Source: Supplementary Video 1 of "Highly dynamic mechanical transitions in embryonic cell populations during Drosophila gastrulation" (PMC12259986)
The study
The authors use line-scan Brillouin microscopy, an optical method that reports on material properties, in living Drosophila embryos. They compare cell populations along the dorso-ventral axis during gastrulation: mesoderm (ventral), neuroectoderm (lateral) and dorsal ectoderm (dorsal).

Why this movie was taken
It is a reference for cell shape, with no Brillouin data and no perturbation. The embryo expresses CaaX-eGFP, which labels cell membranes, shown in inverted grayscale (dark = more signal). It also carries the nuclear marker H2Av-mRFP, which is not shown. The embryo stands upright in agarose, anterior up, and is imaged live by 2-photon microscopy at 22 °C. The single panel is a cross-section about 180 µm from the posterior end, a maximum projection of 3 slices about 1 µm apart. Dorsal is up, ventral down. Frames are 2 min apart, with a clock from -4 to 36 min; time zero is not defined in the caption. Text at upper right and the coloured outlines and arrows were added by the authors. Scale bar 50 µm.

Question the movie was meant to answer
How do the shape and position of cells at different dorso-ventral positions change over time during gastrulation, and do they differ between positions?

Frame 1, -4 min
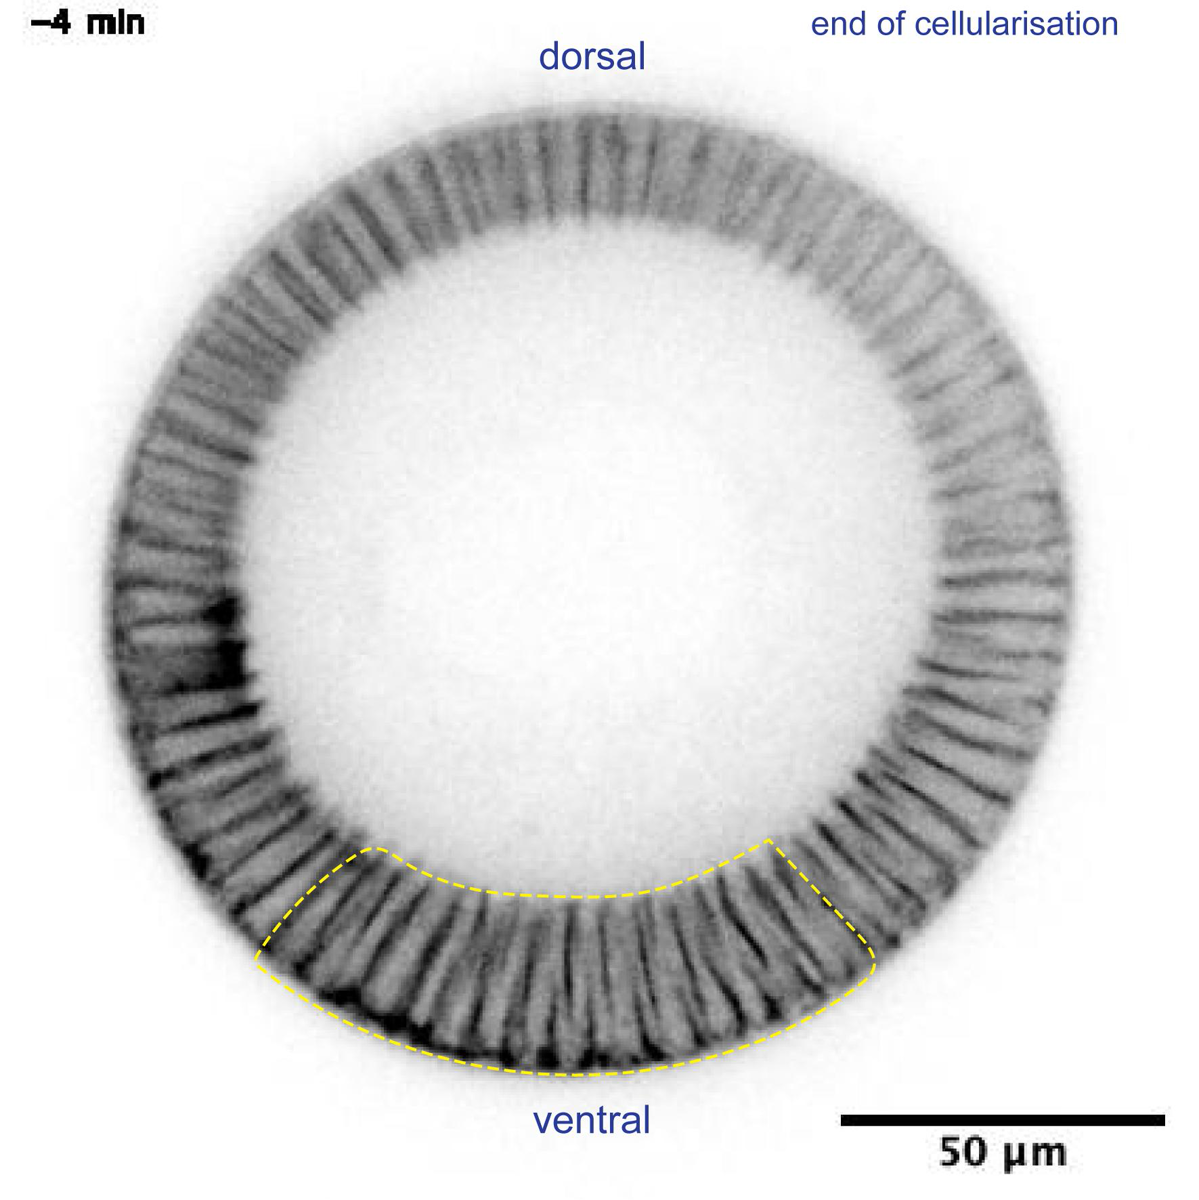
The Drosophila blastoderm is finishing cellularisation, the process in which membrane grows inward between thousands of cortical nuclei and turns a syncytium into a single-layered epithelium. The cells' apical ends face the vitelline envelope and their basal ends face the central yolk, which is unlabelled here. CaaX-eGFP shows lateral membranes as radial lines around the whole circumference, with no furrow or fold yet.

From other work, a ventral-to-dorsal gradient of nuclear Dorsal sets the fates. Twist and Snail specify the ventral mesoderm, where apical actomyosin will constrict cells and drive invagination. The lateral neuroectoderm and dorsal ectoderm carry the same basic machinery but deform differently, while all share a closed shell around nearly incompressible yolk. The movie tests how each population changes shape and position.

The ring is still close to circular, but it is not uniform. The outlined ventral cells, the presumptive mesoderm, are roughly 27 µm tall, against about 20 µm laterally and 16 µm dorsally. Ventral membranes are probably further along in ingression, as reported previously. The stronger apical CaaX signal ventrally may reflect excess or folded apical membrane, though uneven imaging depth could contribute. The apices still follow the smooth outer contour, so no tissue-scale apical flattening or inward bending is evident.

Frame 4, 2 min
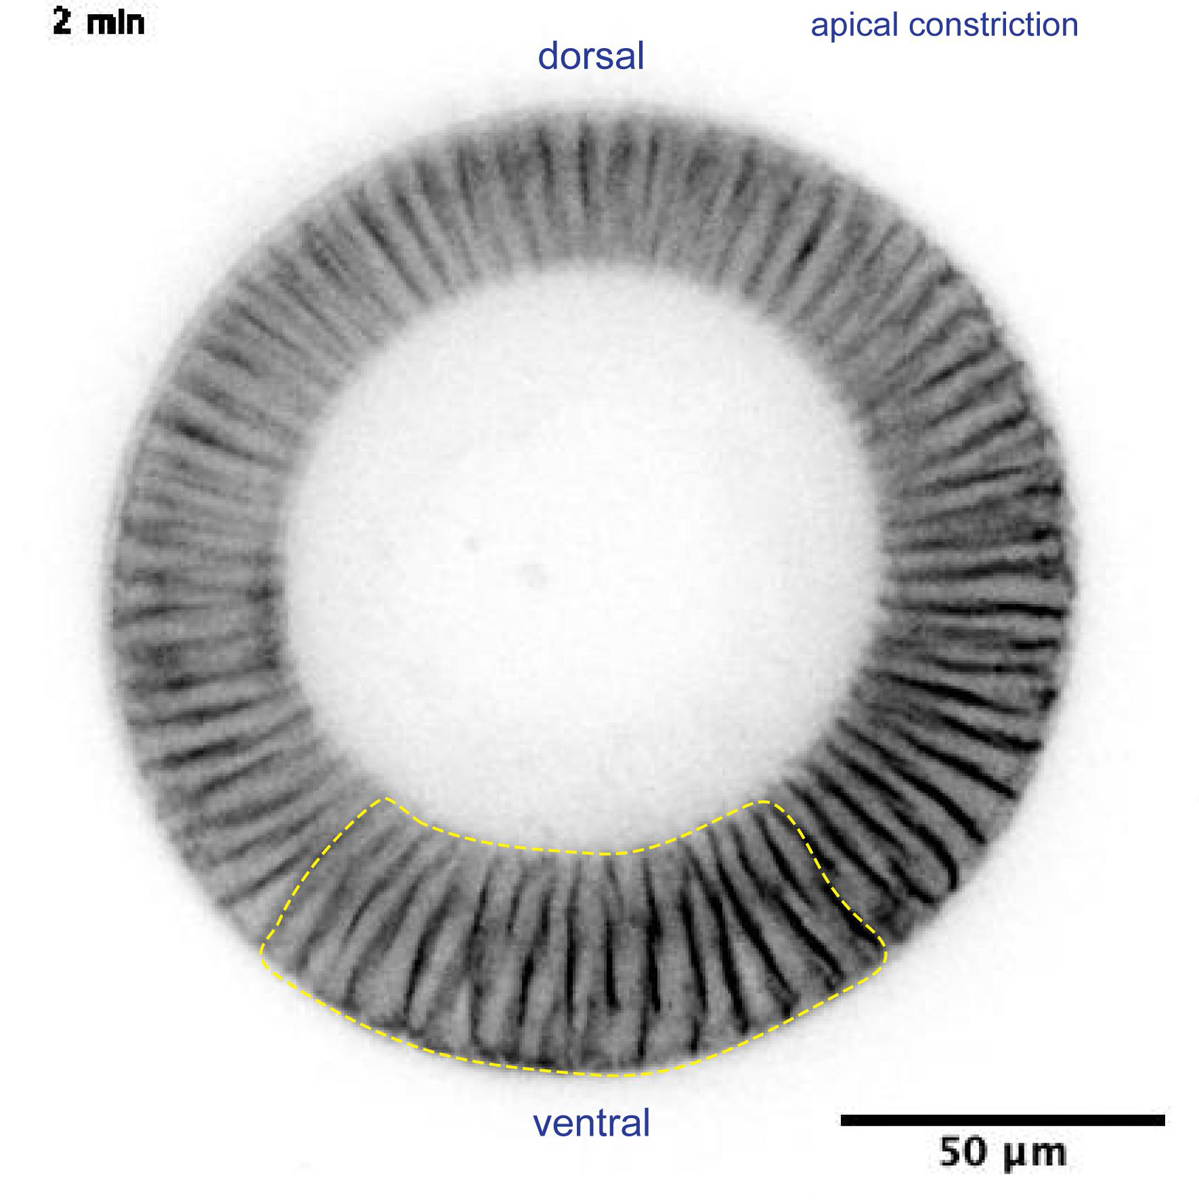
All around the embryo, cells are still completing cellularisation, while the ventral mesoderm is only starting its own programme. The lateral membranes lengthen steadily at slightly over 1 µm/min: from about 27 to 34 µm ventrally, 20 to 26-29 µm laterally and 16 to 24 µm dorsally. Ventral cells thus keep their head start. Because the outer contour holds, the cells grow inward, probably enclosing basal cytoplasm rather than squeezing yolk.

The authors mark 0 min as ventral furrow onset and 2 min as apical constriction. Myosin contraction has probably begun, but the mesoderm's total apical width barely changes and no furrow shows. The clearest hints are slight apical flattening and a curved mesoderm-neuroectoderm border on one flank, where neighbouring membranes also bend, perhaps from early ventral pulling.

The strong ventral apical CaaX signal has faded. Apical membrane reserves may have fed lengthening, but signal also shifts between flanks, making my earlier excess-membrane reading less secure.

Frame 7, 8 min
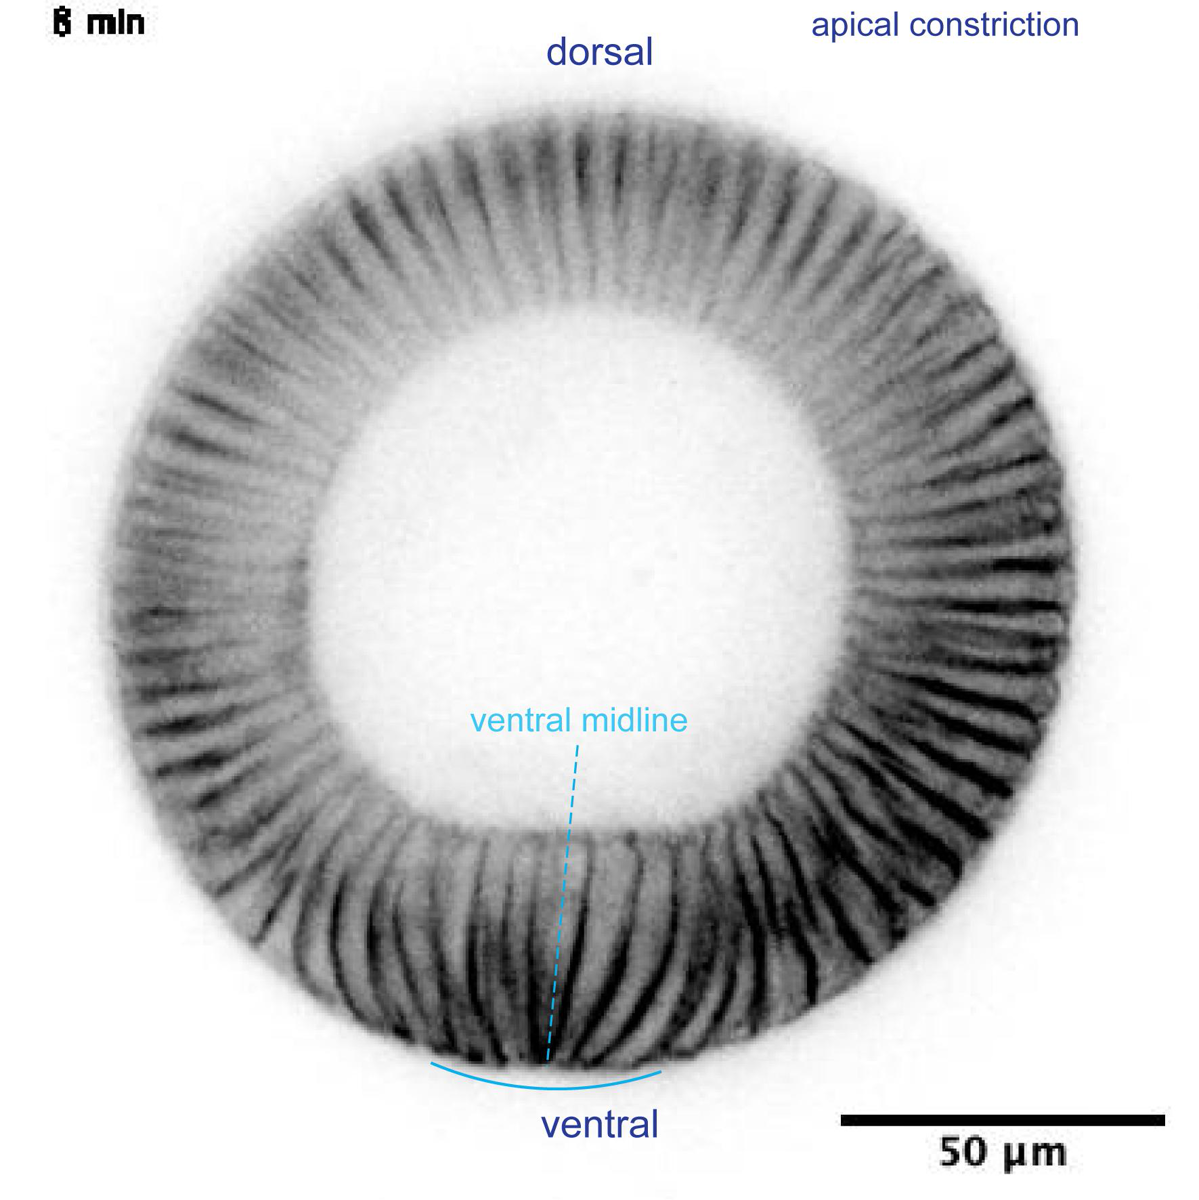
The mesoderm now constricts apically in earnest, and its behaviour separates from the rest of the epithelium. By 4 min the ventral apices flatten and CaaX signal concentrates there. By 6-8 min the lateral membranes bow and converge on the midline, so central cells become wedges with crowded apices and broader bases. Medial apical actomyosin, not labelled here, probably pulls on the junctions and displaces cytoplasm basally. The renewed apical signal probably reflects crowded membrane, unlike the earlier broad signal.

Cells flanking this zone lean and curve toward the midline, and some apices look stretched, as expected if weaker-contracting neighbours yield to the central pull. The ventral basal surface has also flattened.

Lengthening is no longer uniform: mesoderm gains only 2-3 µm (to about 36-37), lateral cells about 4 (to 30-33) and dorsal cells about 6 (to 30). The dorsal cells remain straight and radial, so their gain fits late cellularisation better than ventral pulling. The apical surface has flattened but not yet folded inward.

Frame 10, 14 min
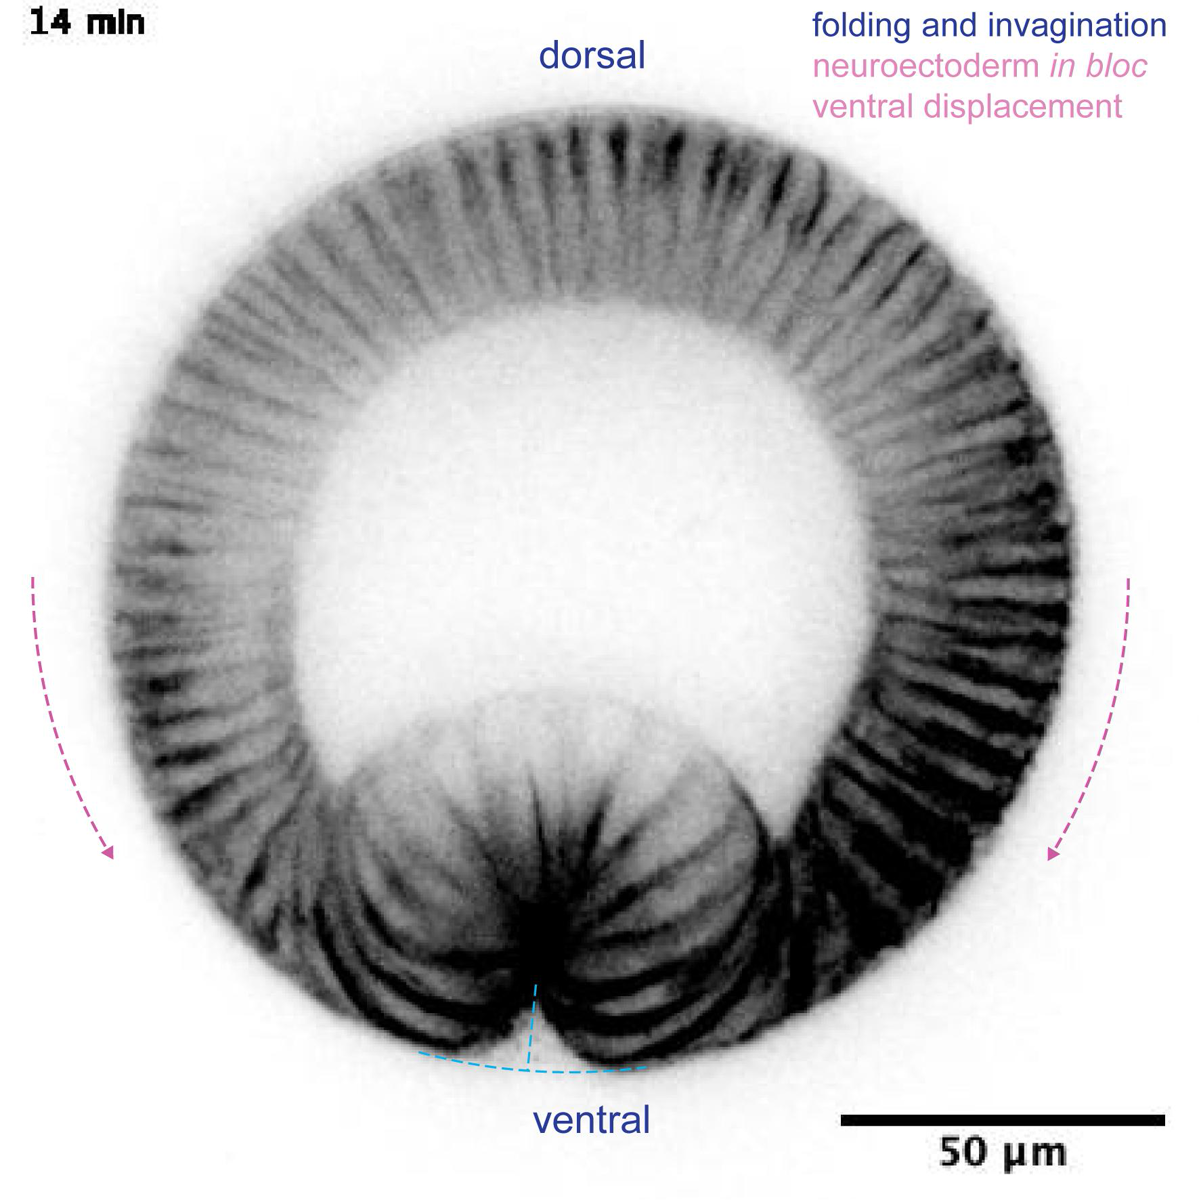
The mesoderm now turns apical constriction into true folding. At 10 min its apices only begin to dip asymmetrically at the midline; the furrow then deepens to about 8 µm by 12 min and 13 µm by 14 min. Meanwhile the basal surface domes into the yolk, rising about 20 µm in total. Medial cells fan from one membrane-dense apical focus to broad bases, probably because actomyosin narrows the apices while conserved volume and basal relaxation let the bases expand. Crowding there hides the true apices, so further lengthening is uncertain.

Peripheral mesoderm cells behave differently, stretching and curving around the core toward the furrow. A basal notch marks their boundary with neuroectoderm.

The authors' arrows mark neuroectoderm moving ventrally as a block. Its cells stay columnar while thinning slightly, to about 29-30 µm laterally, perhaps as they are pulled and displaced yolk spreads sideways; active pushing is not excluded. Dorsal cells hold near 29-30 µm, straight and radial, supporting the view that their earlier growth was cellularisation, now largely finished.

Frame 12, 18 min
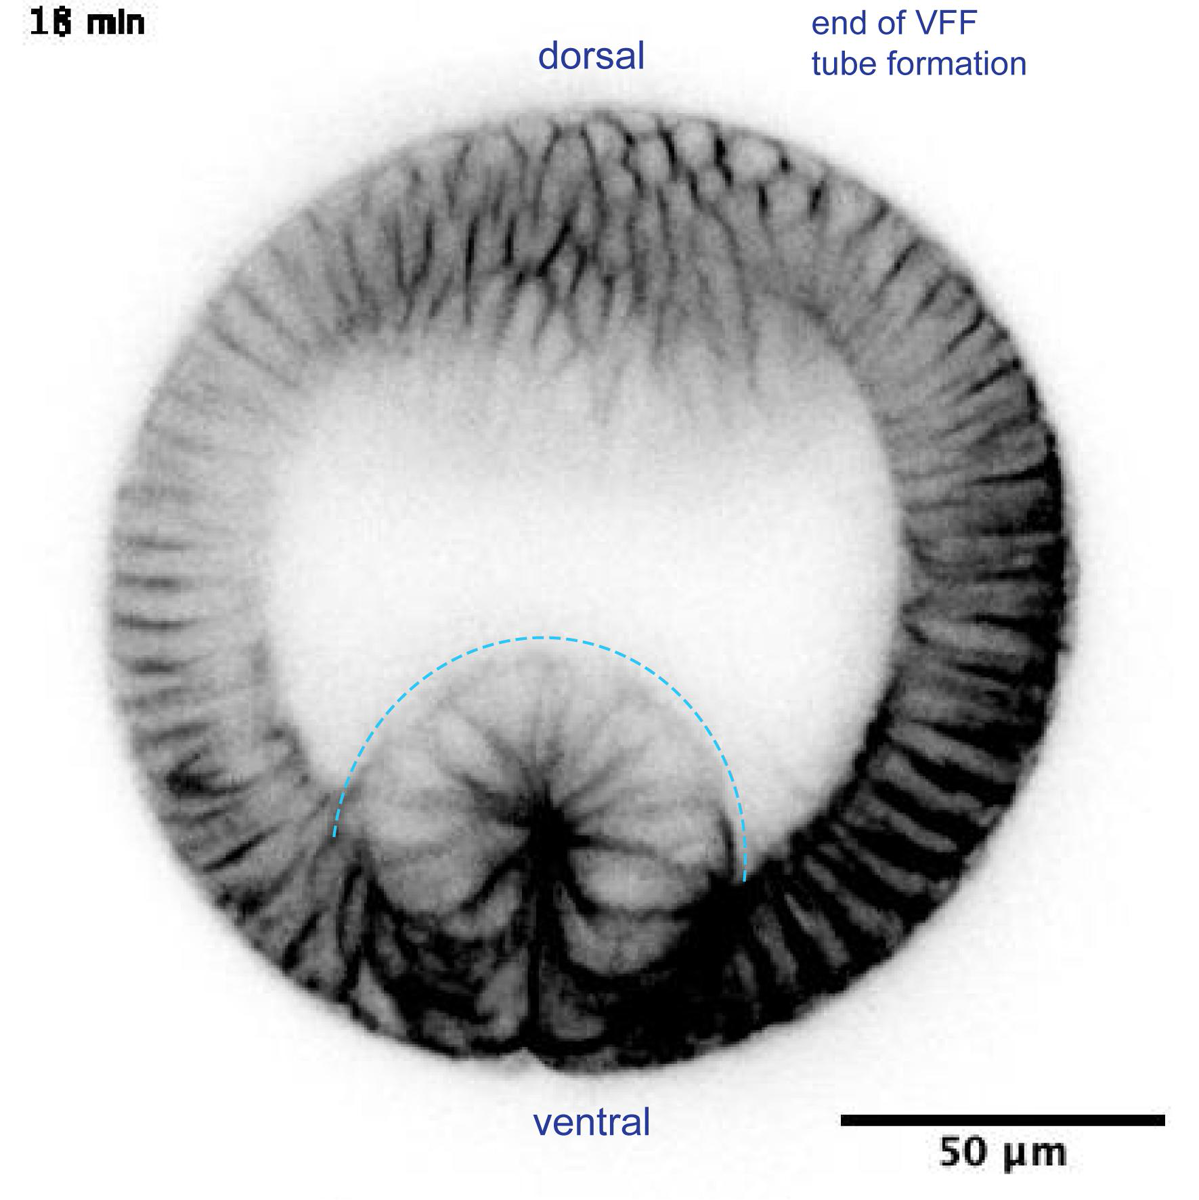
The mesoderm completes its internalisation by shortening its cells and closing into a tube. From 14 to 18 min the apical focus moves inward about 18 µm while the basal dome rises only about 6 µm, so medial cells shorten from roughly 38 to 27 µm and stay wedge-shaped. Stored elastic tension and lateral actomyosin probably drive this, as proposed elsewhere. The furrow lips meet by 16 min, and by 18 min a closed seam joins the compact rosette to the surface. Peripheral mesoderm is drawn in around it.

The neuroectoderm follows as a sheet: its basal border with mesoderm shifts ventrally by almost 10 µm. Lateral cells shorten to about 25-27 µm but stay columnar and keep a spacing near 5.5 µm until 16 min, widening only slightly by 18 min. They may be more than passively stretched: lateral ectoderm also shortens in snail mutants, and may compress the furrow from the sides (PMC8896829).

Dorsolateral ectoderm now changes shape most outside the mesoderm, shortening from about 30 to 23 µm while its cells spread from roughly 5.5 to 6-7 µm wide. This fits softer dorsal cells yielding as the lateral cohort moves ventrally (PMC4846315).

Mid-dorsal cells stay mostly radial until 16 min, then appear as tilted and polygonal outlines. They probably lean along the anterior-posterior axis as posterior tissue begins moving, or dorsal folding starts; oblique sectioning makes their height unreliable.

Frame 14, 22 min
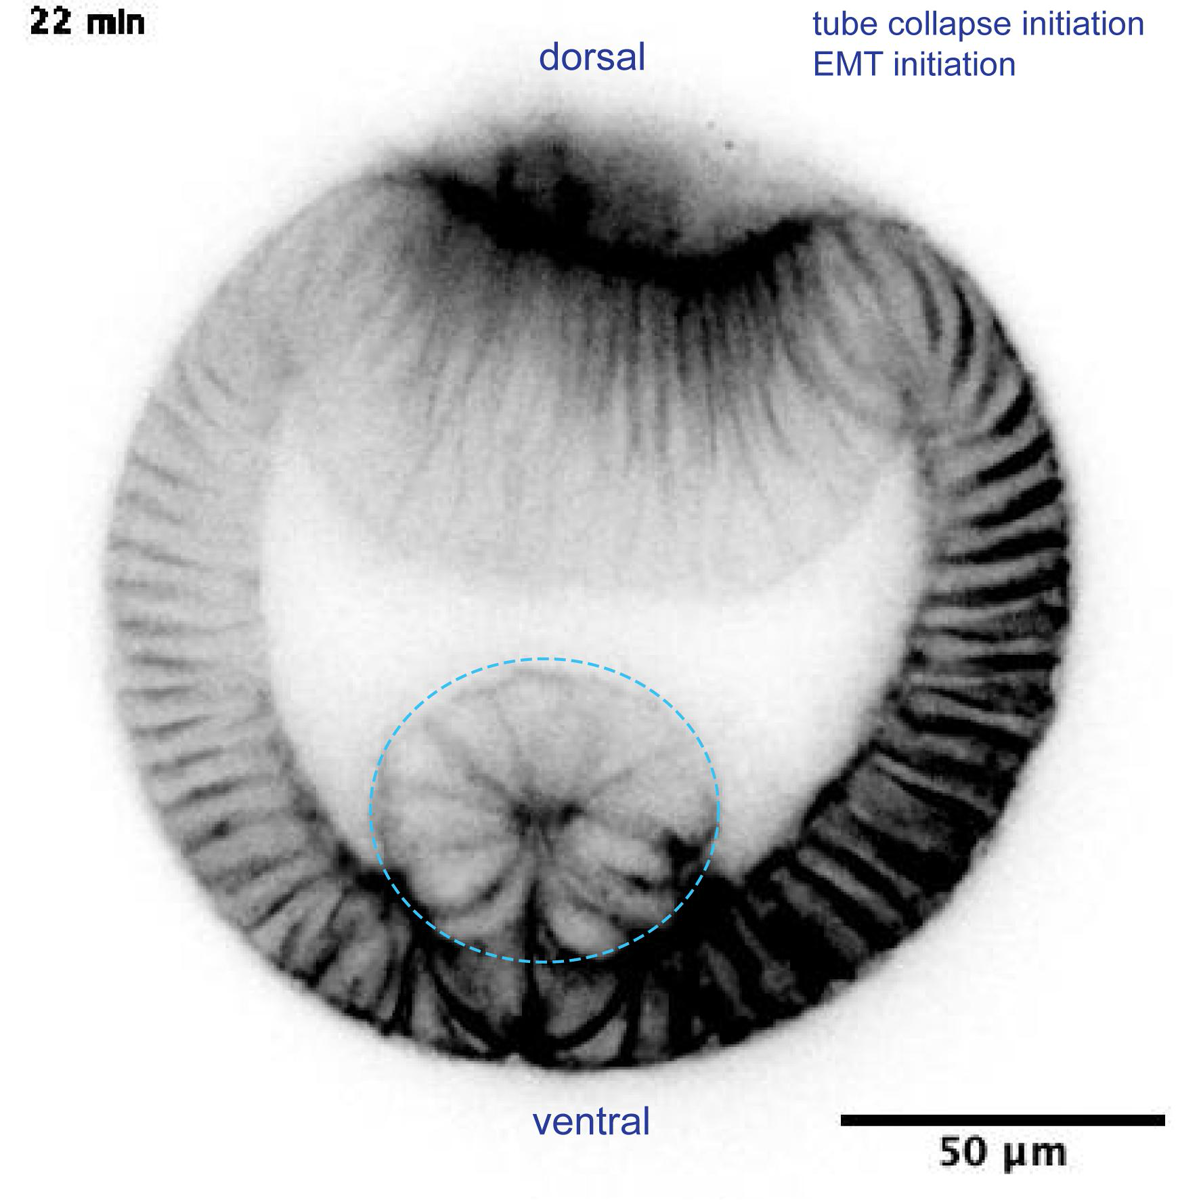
The mesoderm has finished invaginating and its tube is only starting to lose its shape, while extending posterior tissue probably enters this section dorsally. The tube is most compact and distinct at 20 min. By 22 min the tissue itself is only slightly lower (about 46 to 43 µm), its base rising as ectoderm closes below. The apical focus hardly moves while the basal dome has sunk about 3 µm since 18 min, so medial cells shorten to about 22 µm. The fainter, looser focus suggests apical relaxation. The authors mark tube collapse and EMT initiation, but the rosette is intact and no cells have visibly left it. In other work collapse, unlike invagination, needs FGF signalling from the ectoderm (PMC3634451).

Neuroectoderm now closes beneath the tube as arched cells meeting at the midline. Lateral cells remain columnar at about 24-25 µm, so thinning has slowed.

Dorsally, en face apices give way to a membrane-dense concave surface about 20 µm deep. This is probably the apically constricting posterior midgut plate, carried forward with germband extension, with blurred pole cells above; a dorsal transverse fold is less likely. The roughly 50 µm membrane streaks beneath could be truly tall cells or cells cut obliquely.

